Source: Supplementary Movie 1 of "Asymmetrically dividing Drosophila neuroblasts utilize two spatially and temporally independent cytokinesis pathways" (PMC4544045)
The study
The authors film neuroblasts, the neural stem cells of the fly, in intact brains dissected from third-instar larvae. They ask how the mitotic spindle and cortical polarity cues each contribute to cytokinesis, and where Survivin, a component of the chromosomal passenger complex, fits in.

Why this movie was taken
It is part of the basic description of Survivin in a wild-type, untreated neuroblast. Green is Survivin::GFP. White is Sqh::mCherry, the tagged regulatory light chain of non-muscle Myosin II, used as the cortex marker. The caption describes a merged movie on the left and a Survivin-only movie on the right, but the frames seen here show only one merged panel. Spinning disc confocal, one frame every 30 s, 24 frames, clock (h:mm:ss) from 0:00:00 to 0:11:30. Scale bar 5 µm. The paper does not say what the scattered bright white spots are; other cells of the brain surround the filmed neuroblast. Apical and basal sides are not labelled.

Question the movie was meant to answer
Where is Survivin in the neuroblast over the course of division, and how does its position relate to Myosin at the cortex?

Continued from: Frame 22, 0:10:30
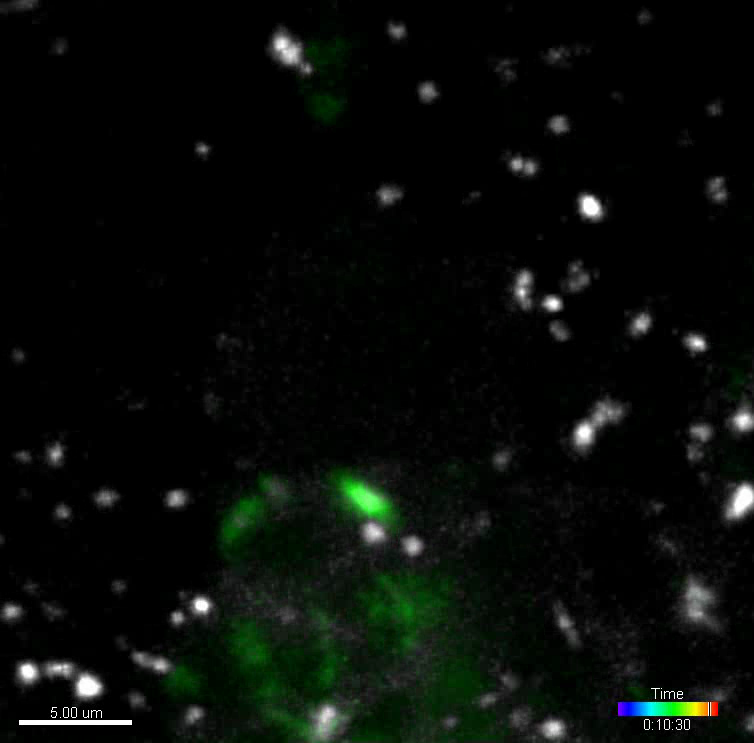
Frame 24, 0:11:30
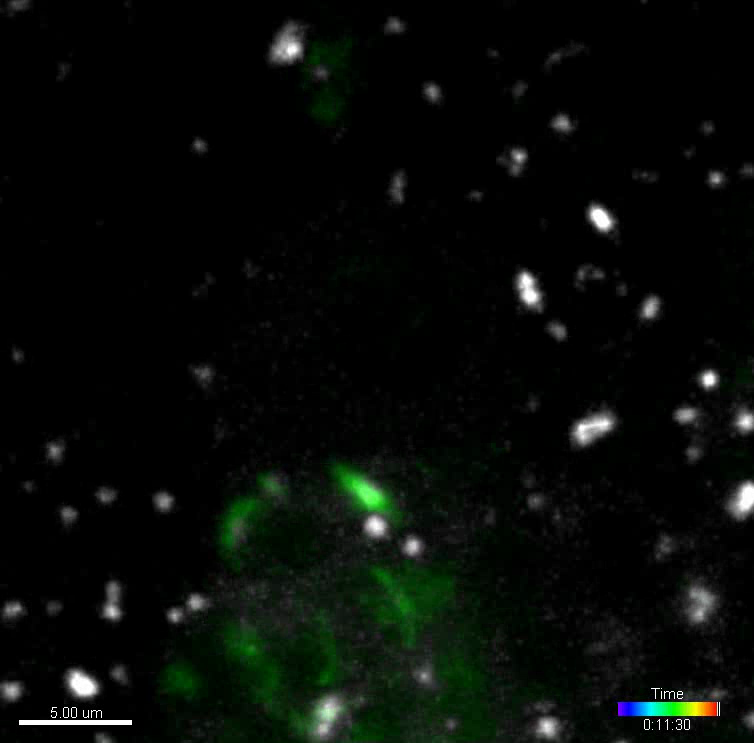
The future neuroblast and its presumed ganglion mother cell stay joined by a stable midbody, and no cut is visible by the end of the movie. Survivin still forms one continuous body about 3 µm long that runs past a myosin core at both ends. The bridge has stopped tilting. It shifted back by about 0.3 µm, but landmarks beside it shifted equally, so it is now still relative to its surroundings and the daughters have probably settled against each other. Its apical-facing end now tapers to a finer tip, perhaps as the microtubule bundle thins there, though a slight focus change could look similar.

The myosin core has held its brightness over this last minute, so its earlier dimming has levelled off without reversing; a remnant of the ring probably persists around the bundle. No lasting myosin rim has returned at the apical cortex.

Over this division, Survivin moved from the probable centromeres to the central spindle, then also joined myosin at the furrow cortex after furrowing began, and both ended in the midbody. The order shows association, not whether Survivin drives constriction.

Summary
This neuroblast divides unequally. The spindle separates its chromatids, while myosin reorganises from a cortical coat into a basally displaced ring. Survivin travels through both systems. At 0:00:00 it forms a compact band, probably clustered centromeres at metaphase. By 0:00:30 the band has split, and the two sets separate to about 10.5 µm by 0:01:30 and 12.5 µm by 0:02:30. Survivin then transfers to the central spindle: midzone patches appear at 0:01:30 and strengthen as the chromatid pools fade. Myosin halves apically by 0:00:30 and forms an open cup by 0:01:30; the apical cortex bulges outward as it clears, about 2.3 µm by 0:01:30 and about 3 µm in all. The flanks start to narrow by 0:01:30, a furrow is recognisable at 0:02:30, and the basal cortex has lost its myosin band by 0:03:60. Survivin probably joins the furrow cortex by 0:02:60 and is clearly there by 0:03:60. The ring tightens around the midzone bundle, making the two pools inseparable near 0:05:60, and constriction slows by 0:07:30. The resulting midbody, rich in Survivin with a myosin core, thins and tilts but shows no cut by 0:11:30. A weak apical myosin rim appears around 0:04:60, then fades.

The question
The movie answers where Survivin goes clearly, and its relation to myosin well, within a single plane. Survivin is confined to the central band at 0:00:00 and to the chromatid sets and midzone at 0:01:30, with none detectable in the myosin-lined cortex. At 0:03:60 it occupies two sites: midzone clumps, and paired streaks overlapping the densest furrow myosin. At 0:07:30 both signals share one spot, and at 0:11:30 Survivin extends beyond the myosin core of the midbody. Cortical recruitment is visible only after narrowing begins, though weaker signal could have been missed. The movie cannot show the source of cortical Survivin or whether it drives constriction. In mammalian cells a kinesin that binds myosin II brings Aurora B to the equatorial cortex (PMC3672163), so recruitment through myosin is one possibility here. The apical-basal assignment is inferred, but the order of myosin loss matches that known in fly neuroblasts (PMC5680339).

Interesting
First, the midzone Survivin sits about 2 µm apical to the ring at 0:03:60, then moves basally into it while the ring hardly shifts. The cortex may set the furrow position and draw the spindle bundle toward it. I am confident of the offset but less sure of its cause, because a tilted ring complicates the geometry. Volumetric imaging with labelled microtubules, and polarity mutants, would test this.

Second, the midbody swings away from the division axis between 0:07:30 and 0:10:30, then holds its angle. A companion movie of another wild-type neuroblast, with labelled microtubules, shows a midbody bundle tilting in a similar way across a myosin core, so the tilt may be common. Rearranging daughters or crowding neighbours may cause it, but that is a guess. A membrane marker, and comparison with isolated dividing neuroblasts, would help.

Third, Survivin forms a persistent patch beside the division site in what is probably a neighbouring cell. It looks crescent-shaped at 0:07:30 and 0:11:30, capping a round dark area. In a companion movie with labelled DNA, some neighbouring cells carry Survivin around their nuclei, so signal beside a nucleus is the likeliest reading. An older midbody remnant or cortical Survivin in an earlier-born daughter remain possible, and my confidence is low. Lineage tracing with membrane, nuclear and midbody markers could distinguish them.

